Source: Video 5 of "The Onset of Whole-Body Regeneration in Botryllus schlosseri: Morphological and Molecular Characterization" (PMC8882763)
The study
The authors surgically remove all zooids (adult individuals) and peribranchial buds from colonies of the tunicate Botryllus schlosseri. What stays on the glass slide is mainly the tunic (soft shared matrix) and its network of vessels, which end in blind tips called ampullae. They then study the early response using time-lapse filming, microscopy and transcriptomics.

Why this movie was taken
Whole operated colonies were filmed at 18°C in filtered seawater with a camera and macro objective, one photograph every 5 min for up to 8 days. This is a single-panel, digitally magnified view of an area where regeneration occurred or was expected. The printed label reads "0 to 8 days after injury"; there is no running clock or scale bar. No fluorescent marker is described for these films, so colours do not report a label. The white circle was added by the authors to mark a place to follow.

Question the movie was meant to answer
What happens over time at the circled place and in the surrounding vessels and tunic after surgery?

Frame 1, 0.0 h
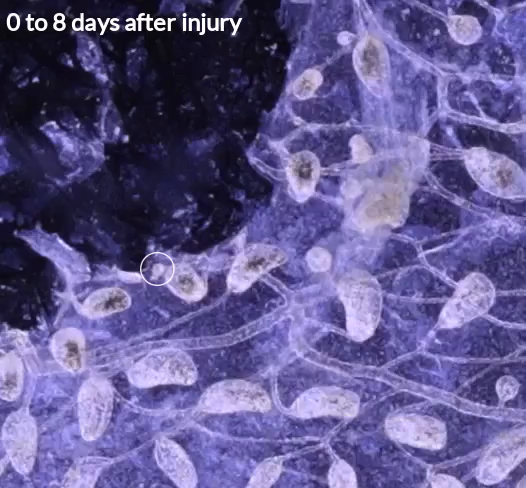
This is the leftover vasculature of a *Botryllus* colony that has just lost its feeding adults and buds. Vessels, each a single-layered epithelial tube carrying blood cells, branch through the translucent tunic and end in swollen blind ampullae. In an intact colony, zooid hearts drive blood through this shared network and the ampullae add their own contractions, roughly one every 90 s and in step across the colony (PMC9720745). Blood keeps circulating in operated colonies after all zooids are removed (PMC8675491), although one image every 5 min is too sparse to follow individual beats. The experiment asks whether this remnant can seal its cut vessels, reorganize and build a new body. Where such a body would come from is disputed. In the related *Botrylloides*, stem-like blood cells start it (PMC7477574), whereas one study of *B. schlosseri* traced every new zooid to a small piece of bud tissue left outside the vessels (PMC8675491).

At time zero the injury is open. A ragged tunic margin borders the emptied zooid site, and torn strands and vessel stubs reach into the gap. The remaining network looks largely intact, with wide trunk vessels still joined to plump ampullae. Several ampullae near the wound hold dense dark clusters, probably pigment cells and other blood cells. The circled site at the cut edge contains only a small pale body beside an ampulla, which could be a vessel stub, a small ampulla or leftover bud or zooid tissue. No organized zooid is recognizable there.

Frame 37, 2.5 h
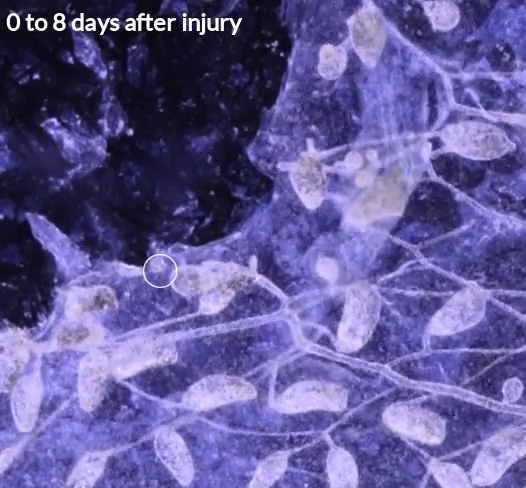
The cut vasculature is pulling back and tightening inside a tunic that largely holds its place. The ampulla beside the circled site moves toward its neighbour from the first frames, and the two press together by about 2 h, as do neighbours farther along the edge, though contact or overlap does not prove that they have fused. From about 1 h, vessels that reached the wound margin withdraw, leaving short stubs, and ampullae are drawn inward along their shortening stalks. Trunk vessels also narrow.

Contraction of the vessel epithelium probably drives this, helped by lost blood pressure and a weakened hold on the surrounding matrix. *Botryllus* ampullae are known to be contractile, and in other experiments bleeding from cut vessels stopped within seconds (PMC4173039). The pulling back seen here over hours is therefore probably more about reshaping the network than about first closing it, although sealing itself is not resolved. The dark clusters loosen in several ampullae, so blood cells are probably being redistributed.

The circled body stays almost in place while the vessels retract, and it becomes fainter and more diffuse. No stalk to a vessel is resolved, so a loose scrap of leftover tissue in the tunic is now at least as likely as a retracting stub, and an early bud is not excluded.

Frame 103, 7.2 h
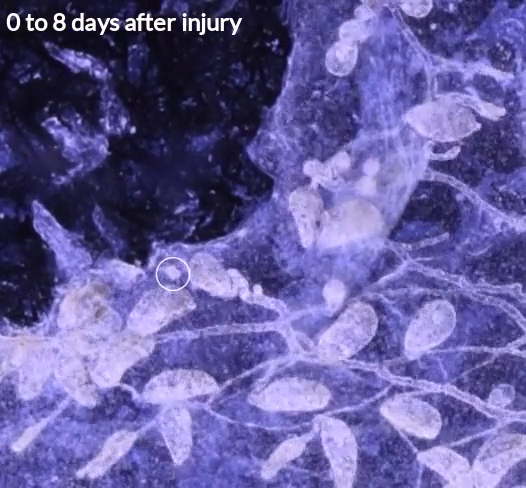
The vascular remnant keeps contracting, and it now separates into retracting pieces and clusters as well as shortening. The two ampullae pressed together beside the circled site slide apart from about 3.2 h and are clear of each other by about 4.6 h, so they had not fused. One is drawn along its stalk toward the ampullae bunching at the wound edge, while the other stays on a vessel that shortens, kinks and becomes beaded. Near the upper wound margin, the vessel linking two ampullae is lost by about 4.9 h, leaving stubby, blunt ends. Those ends suggest closure, though the frames cannot show a seal. The tunic edge barely moves, so the epithelium is probably shortening and sliding through the matrix.

Dark clusters keep dispersing from several ampullae, consistent with blood cells being redistributed.

The circled body condenses from about 4.6 h into a small, rounder spot and, mostly after 5.5 h, shifts inward through the tunic without any visible stalk. That weakens debris and fits a living piece of tissue outside the vessels. In other *B. schlosseri* operations, leftover bud tissue moves toward the vessels in the first hours and joins them (PMC8675491). Here it could also be carried passively by the contracting ampullae, or be a closed vessel fragment, so bud identity remains unproven.

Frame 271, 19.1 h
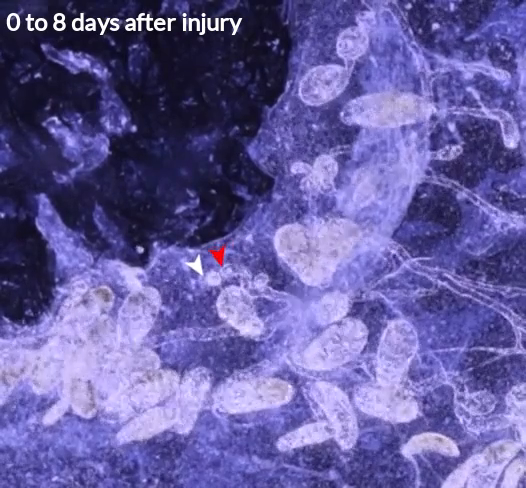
The remnant has moved from simple retraction to remodelling, as connecting vessels shorten, fray or disappear and ampullae gather into tighter groups. Vessels between the central ampullae are ragged by about 12 h, and two of those ampullae meet by about 18 h. Contraction of the vessel epithelium probably continues, while vessel segments may also be dismantled. Two ampullae near the tunic ridge touch by about 8 h and share a heart-shaped outline by 11 h; fusion is possible, but overlap is not excluded.

The circled body, now at the white arrowhead, travels about one ampulla length from its starting place by 12 h and persists as a compact sphere, which makes loose debris still less likely. It keeps pace with the ampulla beside it, so the retracting tissue may be pulling it along. The beaded vessel lies folded over that ampulla. From about 17 h the ampulla draws away, leaving the vessel as a crumpled tube whose rounded free end, at the red arrowhead, reaches toward the sphere and nearly touches it by 19.1 h. Sphere and vessel are therefore coming together, which would suit a tissue fragment gaining a blood supply, but nothing yet shows bud organization.

The complete stillness between about 12 and 16 h is a film pause for adding arrowheads and not a pause in the tissue.

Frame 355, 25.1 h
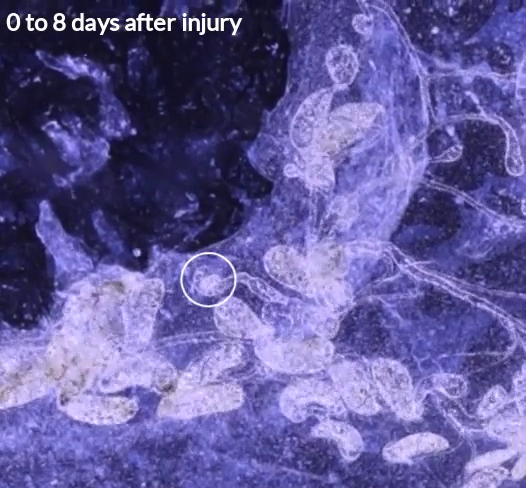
Vascular remodelling is now gathering scattered parts into compact groups. Two ampullae near the upper tunic margin slide together, touch by about 22 h, and reach the small lobed remnant below by 25.1 h. The central ampullae crowd as the spaces between them shrink. Epithelial contraction probably still pulls them along their shortened connections, while the tunic edge stays nearly fixed. The heart-shaped pair's notch deepens after 23 h, which argues against complete fusion.

The crumpled vessel beside the circled site straightens by 21.1 h into a continuous, double-walled tube whose free end reaches the circled sphere. The sphere hardly moves any more, and by 25.1 h it has become a larger, irregular cluster of small outlines. Sphere and vessel tip may be joining or only overlapping. In other operated *B. schlosseri* colonies, leftover buds lie against the vessels after about 24 h and merge with them by two to three days (PMC8675491), so the timing would fit. No organized bud is visible yet.

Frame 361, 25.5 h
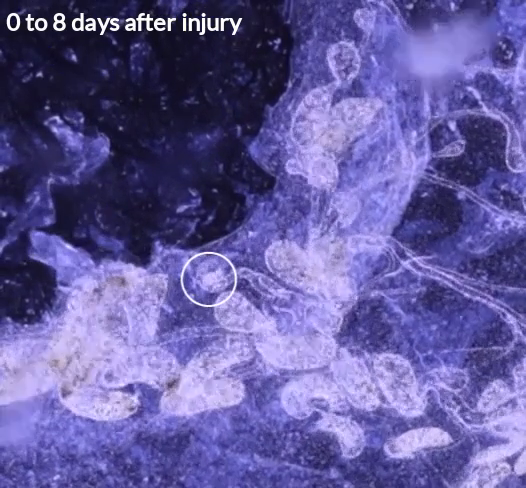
The torn tunic flaps inside the emptied zooid site swing and fold abruptly between 25.1 and 25.3 h, while the anchored tunic edge and ampullae largely keep their positions. Movement this sudden, limited to loose matrix, is probably passive, caused by water flow or handling such as a seawater change, and not by tissue growth or wound closure. It shows how weakly these cut remnants are held compared with the vessel-bearing tunic.

The living vasculature changes less. In the upper group, one ampulla goes from a crescent to a fuller outline and the small lobed remnant below rounds up, consistent with ampullar contraction and blood shifting between chambers, though a slight tilt could contribute.

The circled cluster persists through the disturbance, so it is probably embedded in the tunic. The neighbouring vessel now ends in a rounded tip just short of it, which weakens my suggestion that the two were joining. No bud layers or chambers are recognizable.

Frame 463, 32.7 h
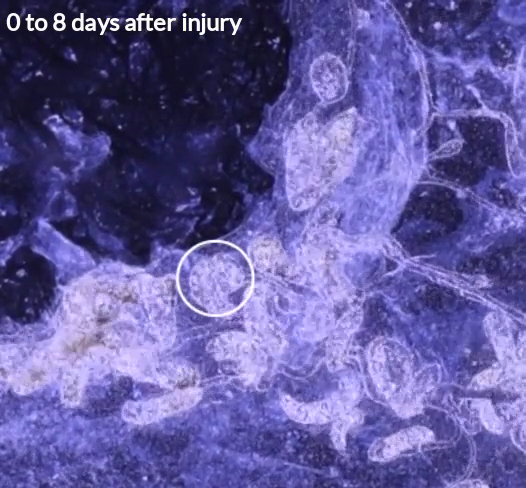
The circled body is now inflating: it stays compact until about 28 h, then swells from 29 to 32.7 h into a rounded, granular body nearly twice as wide. At 27 to 28 h a thin curved outline surrounds its dense core, and the neighbouring vessel's tip reaches that outline by about 27.6 h, before the growth, which revives the idea of a junction, though overlap remains possible. Growth this fast is too quick for cell division alone, so blood cells and fluid probably enter through the vessel and stretch an epithelial sac. The ampulla just below also touches the body, and the new lower lobe appears at about 29 to 30 h over that ampulla's tip. The ampulla then withdraws into the central mass, so part of the swollen body could be its tip or its contents. A leftover bud gaining a blood supply and a refilled ampulla would look much the same here, and the single curved outline is not enough to show bud layers.

Elsewhere, contraction and gathering continue. The upper pair of ampullae and their small lobed remnant draw into one leaf-shaped mass, with an internal seam still hinting at separate chambers. Central ampullae lose distinct outlines as they crowd together, and dark clusters in the wound-edge group keep shifting, so pigmented cells probably remain mobile.

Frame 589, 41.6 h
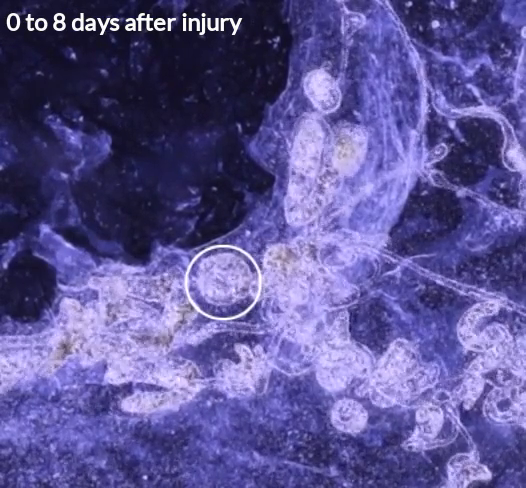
Shortening now bends and packs the vasculature. Ampullae on the side away from the wound curl from rods into hooks and C-shapes by 41.6 h, as expected if epithelium contracts unevenly or a shortening vessel pulls on tissue held by the tunic. Below the central mass, a branched ampulla draws in its arms by about 37 h, keeps a narrow neck at 38 h, and by 39.6 h is a rounded body with a small dark centre. That centre suggests an ampulla curled on itself more than a closed sac, and a thin connection could be hidden. Rounding here shows that a spherical outline alone does not identify a bud.

The upper leaf-shaped mass opens along its seam from about 36 h into a long ampulla and a smaller, pigmented one, so its chambers had not fused. The ampulla above them becomes compact and denser, probably as it contracts around its blood cells.

The circled body stops swelling but becomes rounder and more sharply bounded. That suits a filled epithelial sac, possibly an early bud vesicle or simply a rounded ampulla; no inner layer is resolved.

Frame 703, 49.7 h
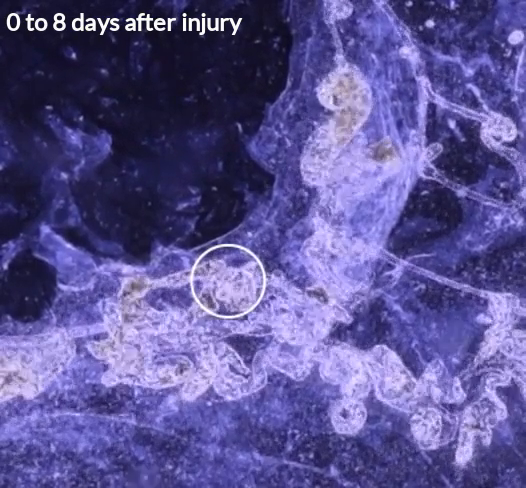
The remnant is exchanging blood cells between chambers while its epithelium keeps contracting. In the upper group, pigmented cells appear in the long ampulla by 44.3 h, concentrate toward its upper end by 47.0 h, then fill the ampulla above, and the two form one S-shaped outline by 49.7 h. This suggests a shared lumen, although the connection itself is not resolved. The smaller pigmented ampulla beside them shrinks to a dark clump, probably as it empties and collapses.

The circled body gains a pigmented crescent at 44.3 h. A pigmented tubular extension from the wound-edge group then reaches its other side, and by 48.4 to 49.7 h the sphere has become lobed and lost its sharp boundary. It is probably contracting or merging with neighbours, though overlap could also hide its edge. This change weakens the bud-vesicle reading and favours a blood-filled ampulla, although a bud joined to the vessels would also receive blood cells.

Below, the curled ampulla opens a distinct gap at its centre by about 45 h and reads as a ring, and neighbouring ampullae crowd up to it by 49 h.

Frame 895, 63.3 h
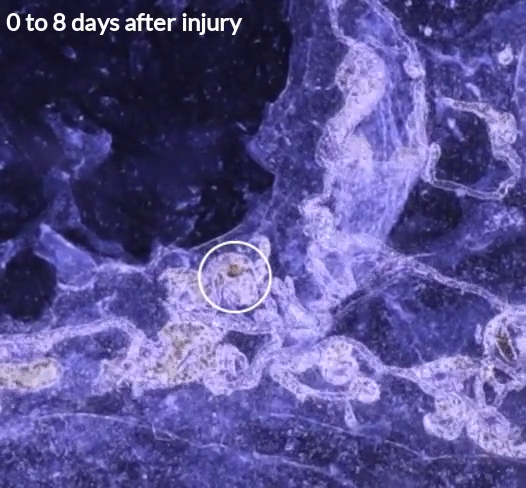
The remnant has shifted from packing together toward reopening its channels. Below and beyond the central mass, crowded ampullae spread into slender double-walled tubes and loops, with a continuous-looking vessel by 61.0 to 63.3 h. The trunk reaching the wound-edge group and the formerly thin vessel beyond the central mass also widen. Blood probably refills these lumens as epithelium relaxes and the network remodels; actual flow and new junctions are not resolved.

The circled body stays irregular until about 56 h, regains a compact, round outline by about 59 h and keeps it while neighbours rearrange. A small pigmented spot inside it, present from about 55 h, becomes a dense central patch by 61 to 63 h. This persistence revives the early-bud reading, but an ampulla remains possible without visible layers or chambers.

The upper S-shaped ampulla loses most of its pigmentation and straightens, supporting blood-cell exit through a shared lumen. Below the central mass, the ring-shaped ampulla opens into a C by 51.7 h, becomes a narrow arm by 54 h and is drawn into its neighbours, so curling was reversible and its lumen was probably never closed off.

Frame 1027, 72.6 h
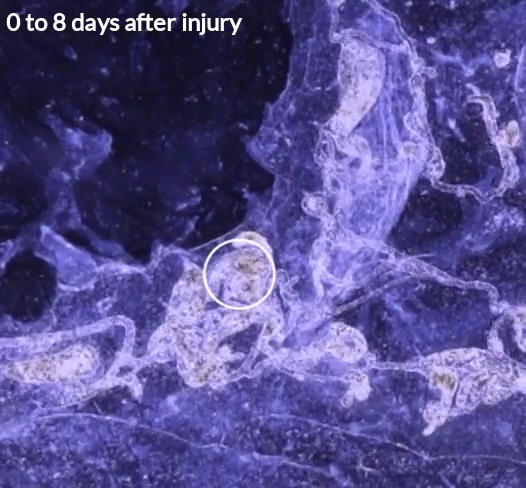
The reopening I described was local or short-lived, because the remnant is contracting again. On the side away from the wound, separate ampullae gather from 64.8 h into one dense mass, which draws in its finger-like ends by 72.6 h while a thin vessel still links it to the central group. The slender loop below the central ampulla shortens into small lobes, and the vessel loop beyond the upper group withdraws its free end. Epithelial contraction probably drives all three.

Blood cells still shift between chambers. Pigmentation in the upper ampulla is strong at 66.4 and 69.5 h and weaker in between and afterwards, suggesting repeated filling and emptying, though sampling is too sparse to give a rhythm.

At the wound edge, spaces open between tubular strands, leaving a looser vessel network. The circled body's compact pigment patch breaks up by about 65 h, its pigment lies scattered through the body until about 71 h, and a patch gathers again by 72.6 h. A small pale ampulla at its margin meanwhile grows steadily into a hooked cap. The pigmented cells may be leaving and returning, as in a blood-filled chamber, or only spreading and regrouping inside one sac; no bud layers are resolved.

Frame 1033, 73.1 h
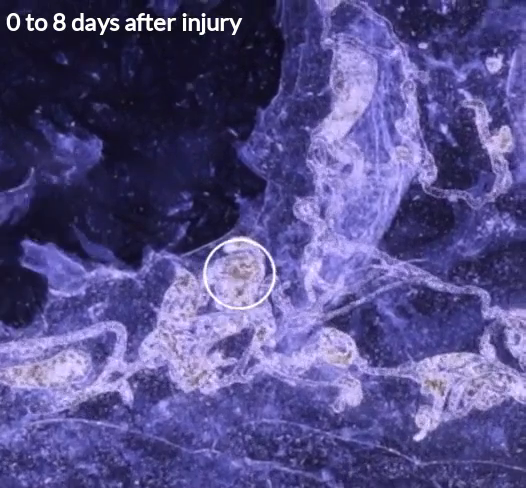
The colony was probably disturbed by handling again. Between 72.6 and 72.8 h the vessels, ampullae and tunic edge all shift together by the same small distance, so this is the preparation moving and not tissue migrating. In the same step, the upright tunic strand across the emptied zooid site loses its link to the margin, leaving a small tapered flap, and other loose scraps change shape. It probably tore or was folded away, as cut matrix with no living support might, while the vessel-bearing tunic keeps its spacing. A seawater change could explain both this jump and the similar one near 25 h.

The vessels respond only slightly. The small pale ampulla capping the circled body draws back and loses its hooked side, and pigment gathers along one side of a central ampulla, consistent with contraction and blood shifting, though tilt may contribute. The circled body rides along with its neighbours, so it is embedded in the tunic or held by vessels. Its pigment looks more central mainly because the preparation moved beneath a fixed circle, and no bud layers are resolved.

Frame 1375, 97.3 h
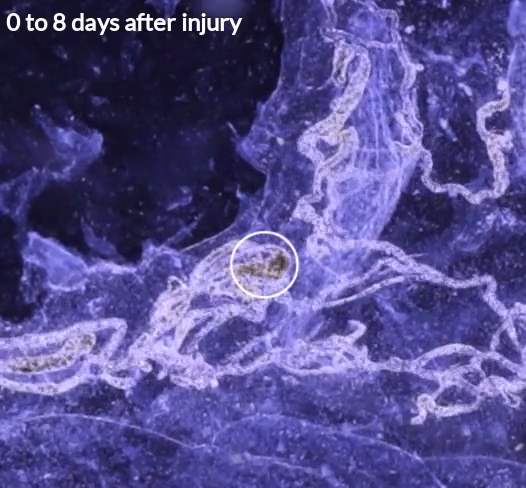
The vascular remnant is shifting from bulky blood-filled ampullae to a network of slender tubes. The dense mass away from the wound opens into double-walled loops by about 85 h, so the gathering I described at 72.6 h was reversible. The pigmented central ampulla curls into a hook between 81 and 89 h, then flattens into narrow strands, and the upper ampulla thins to a sinuous tube. Blood cells are probably leaving these chambers as the epithelium contracts and remodels around smaller lumens; some may also be cleared.

Pigmented cells meanwhile become concentrated at the circled site. A patch at 77 h is joined by a second streak by 84 h, and the two form a dense band that is largest near 90 h. By 95 to 97 h this dark pigment runs along a narrow, bending channel beside paler tissue, and the bend extends away from the wound-edge group. Pigment lasting this long weakens my free-exchange reading and suggests retention. The channel shape, however, fits a vessel or ampulla better than a bud wall, so the pigment may lie in a chamber next to any bud. A narrowing ampulla farther along the wound edge also concentrates pigment from 85 h, so pigment alone cannot identify a bud. No layers are resolved.

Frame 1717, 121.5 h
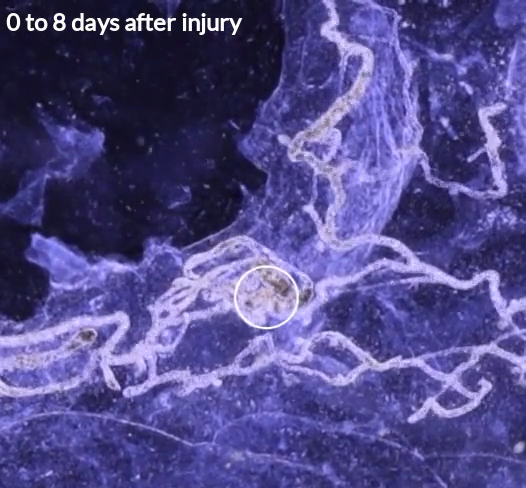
The circled site now sorts into two neighbouring parts, a pigment-filled vessel bend and a paler lobed body. From about 99 h the dark pigment lies in a hairpin-shaped tube, and a separate, yellowish patch is visible in the pale tissue below it. The authors' circle stays on the bend until about 109 h and then moves down onto the pale tissue, so the earlier dense pigment belonged at least partly to the adjoining vessel, and following one body through this interval depends on their choice.

The pale body becomes distinct from 109 h, and by about 114 to 121.5 h it contains small pale compartments and scattered pigment. A vesicle whose epithelium is folding into chambers would look like this, so a developing bud is now the better reading, though overlapping ampullae could mimic lobes and no organ is identifiable. Vessels converge on the site and could bring cells and nutrients.

Elsewhere, ragged clumps resolve into slender, smooth tubes, and the tangle below the circle becomes a simple branched network. Epithelial contraction and pruning probably continue. A short blind side branch grows from the far vessel after about 109 h, is longest near 119 h and begins to shorten by 121.5 h, so some vessels can also sprout, at least briefly. The wound-edge ampulla's pigment shrinks toward its tip.

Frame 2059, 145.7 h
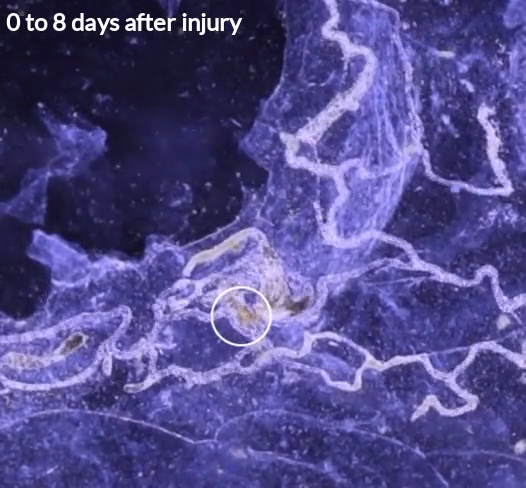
The circled tissue is reorganizing and moving away from the wound edge, and its two pigment populations draw farther apart. A yellowish-brown patch condenses inside the circled body as it shifts, while the darker pigment stays behind at the bend of the adjoining vessel and along a pale chamber reaching up to the wound edge. That supports separate compartments. The small lobes seen at 121.5 h blur, and from about 134 h a clear space opens beside the patch. It could be a fluid-filled bud chamber, but it resembles the surrounding tunic and may be a gap between strands. Bud development remains plausible, with no identifiable organ. Condensing pigment does not settle it, because buds that are being resorbed in *B. schlosseri* also gather pigmented cells (PMC8675491).

Blood cells are also probably being redistributed. The upper ampulla loses its dark pigment by about 137 h, while the vessel along the wound edge fills with yellowish granular contents from about 128 h. A direct transfer between them is not visible.

Pruning continues: a blind arm of the lower network withdraws, leaving a single hooked tube. The far vessel's side branch has shrunk to a bump by about 128 h and is gone by about 131 h, so it was not a lasting sprout.

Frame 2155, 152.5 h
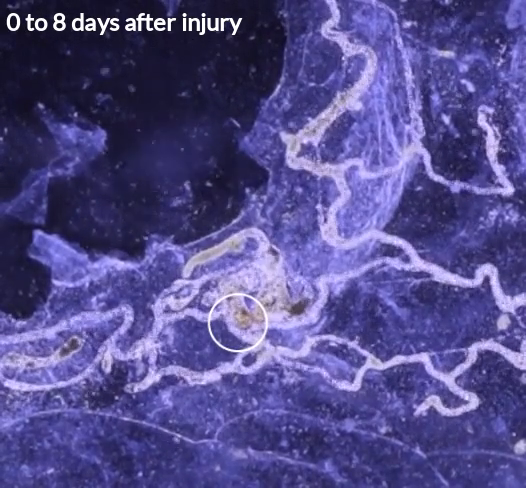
The circled tissue is consolidating slowly rather than changing form. Its yellowish-brown patch tightens and darkens, most clearly in the last few hours, inside a body whose outer border now runs smoothly into a curved tube toward the adjoining vessel. The dark pigment at that vessel's bend stays put, so the two pigment populations remain separate. This retention suits cells held in a developing bud, but trapped or degenerating blood cells in a closed vascular pocket would look similar. The clear space beside the patch persists without enlarging or gaining a resolved wall, which adds little support for a bud chamber.

Blood cells still move elsewhere. Brownish granular cells reappear in the upper ampulla by about 151 h, so its earlier clearing was not final. On the vessel descending from the wound edge, a diffuse dark streak condenses into a compact clump, probably blood cells gathering in a narrowed lumen. The slender network otherwise largely holds its layout, so pruning has slowed.

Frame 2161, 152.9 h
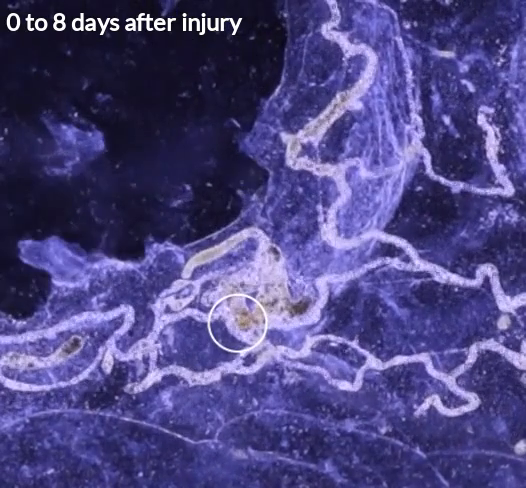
The colony was probably disturbed again, as near 25 and 73 h, possibly by a seawater change. Within about 20 min, the loose tunic scrap in the emptied zooid site loses its lower part from view, by folding or detaching, and the flap on the wound margin swings outward. The anchored tunic edge and vessels stay in place, so this is passive movement of cut matrix and not wound closure.

The living vessels respond modestly. The chamber beside the circled site, descending from the wound edge, becomes paler and fuller, while the thin cross-vessel below the upper ampulla narrows. Epithelial contraction in one segment probably pushes blood into another, though slight tilt or refocusing could contribute.

The yellowish-brown patch and the darker pigment at the vessel bend both hold position through the disturbance, so neither is loose in the water or easily flushed. That fits cells retained in a bud or in a closed vascular pocket, and no bud layers are resolved.

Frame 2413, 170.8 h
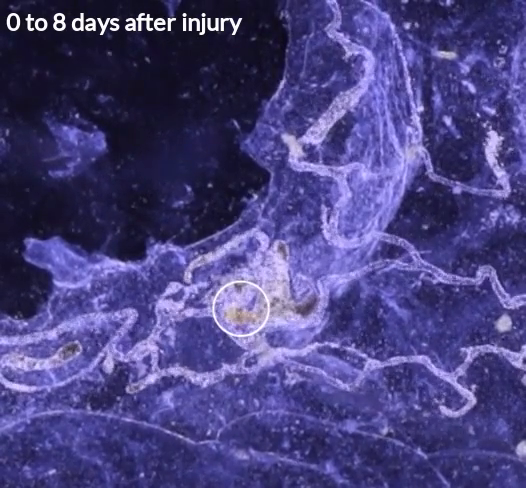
The vascular remnant is losing blood cells from its peripheral network. Vessels look evenly packed until about 160 to 162 h, thin out from about 164 h, and by 168 to 171 h many are pale tubes with two granular walls; the brightly filled area of the network falls by nearly half while the tunic keeps its brightness. The tubes keep most of their width, so fluid probably remains in the lumen while cells leave, settle against the walls or are cleared. Such widespread clearing could reflect blood gathering elsewhere or failing circulation. In other operated *B. schlosseri* remnants that made no zooid, blood flow had stopped and pigmentation had increased by day 12 (PMC8675491). The upper ampulla loses its brownish contents by about 160 h and the wound-edge vessel by about 168 h, without a matching build-up at the circled site.

There, the yellowish-brown patch stays compact until about 167 h and then loosens into a paler band by 171 h, while the tissue shifts toward the wound edge. This weakens my reading of steady consolidation; remodelling or breakdown of pigmented cells are both possible. No bud layers are resolved. A brown patch in the adjoining chamber at 158.9 h is gone by 161.8 h, so some cells still moved then.

That chamber narrows away from the wound-edge vessel, while the far blind arm and lower hooked tube shorten, so regression continues.

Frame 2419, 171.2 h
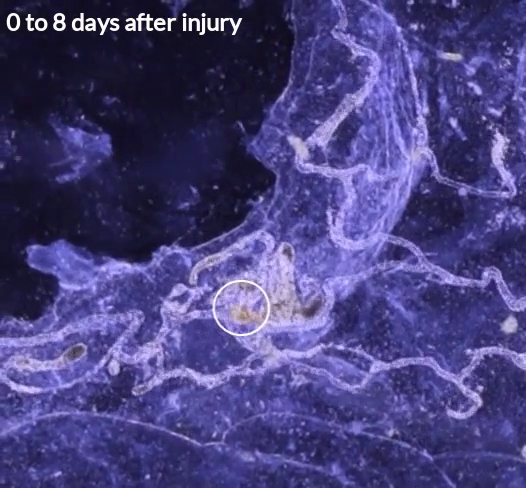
The vascular remnant and its tunic shift together by a small, uniform amount within about 20 min. Even the loose scraps in the emptied zooid site move the same way, so the slide or camera was probably nudged. This is not tissue migration, and the pigment's new position within the fixed circle is no evidence that the circled tissue moved.

Beyond the shift, the living tissue changes little. The upper ampulla becomes slightly narrower, especially toward its upper end, and the chamber beside the circled site shows a more sharply rounded dark tip. Epithelial contraction and small movements of blood cells could explain both, which would mean some contractility survives in the cleared network, but tilt or refocusing could look similar.

The yellowish-brown patch looks a little more compact and stays separate from the darker pigment at the vessel bend. Both remain retained through another disturbance, but no bud layers or organs are resolved, so bud identity stays unproven.

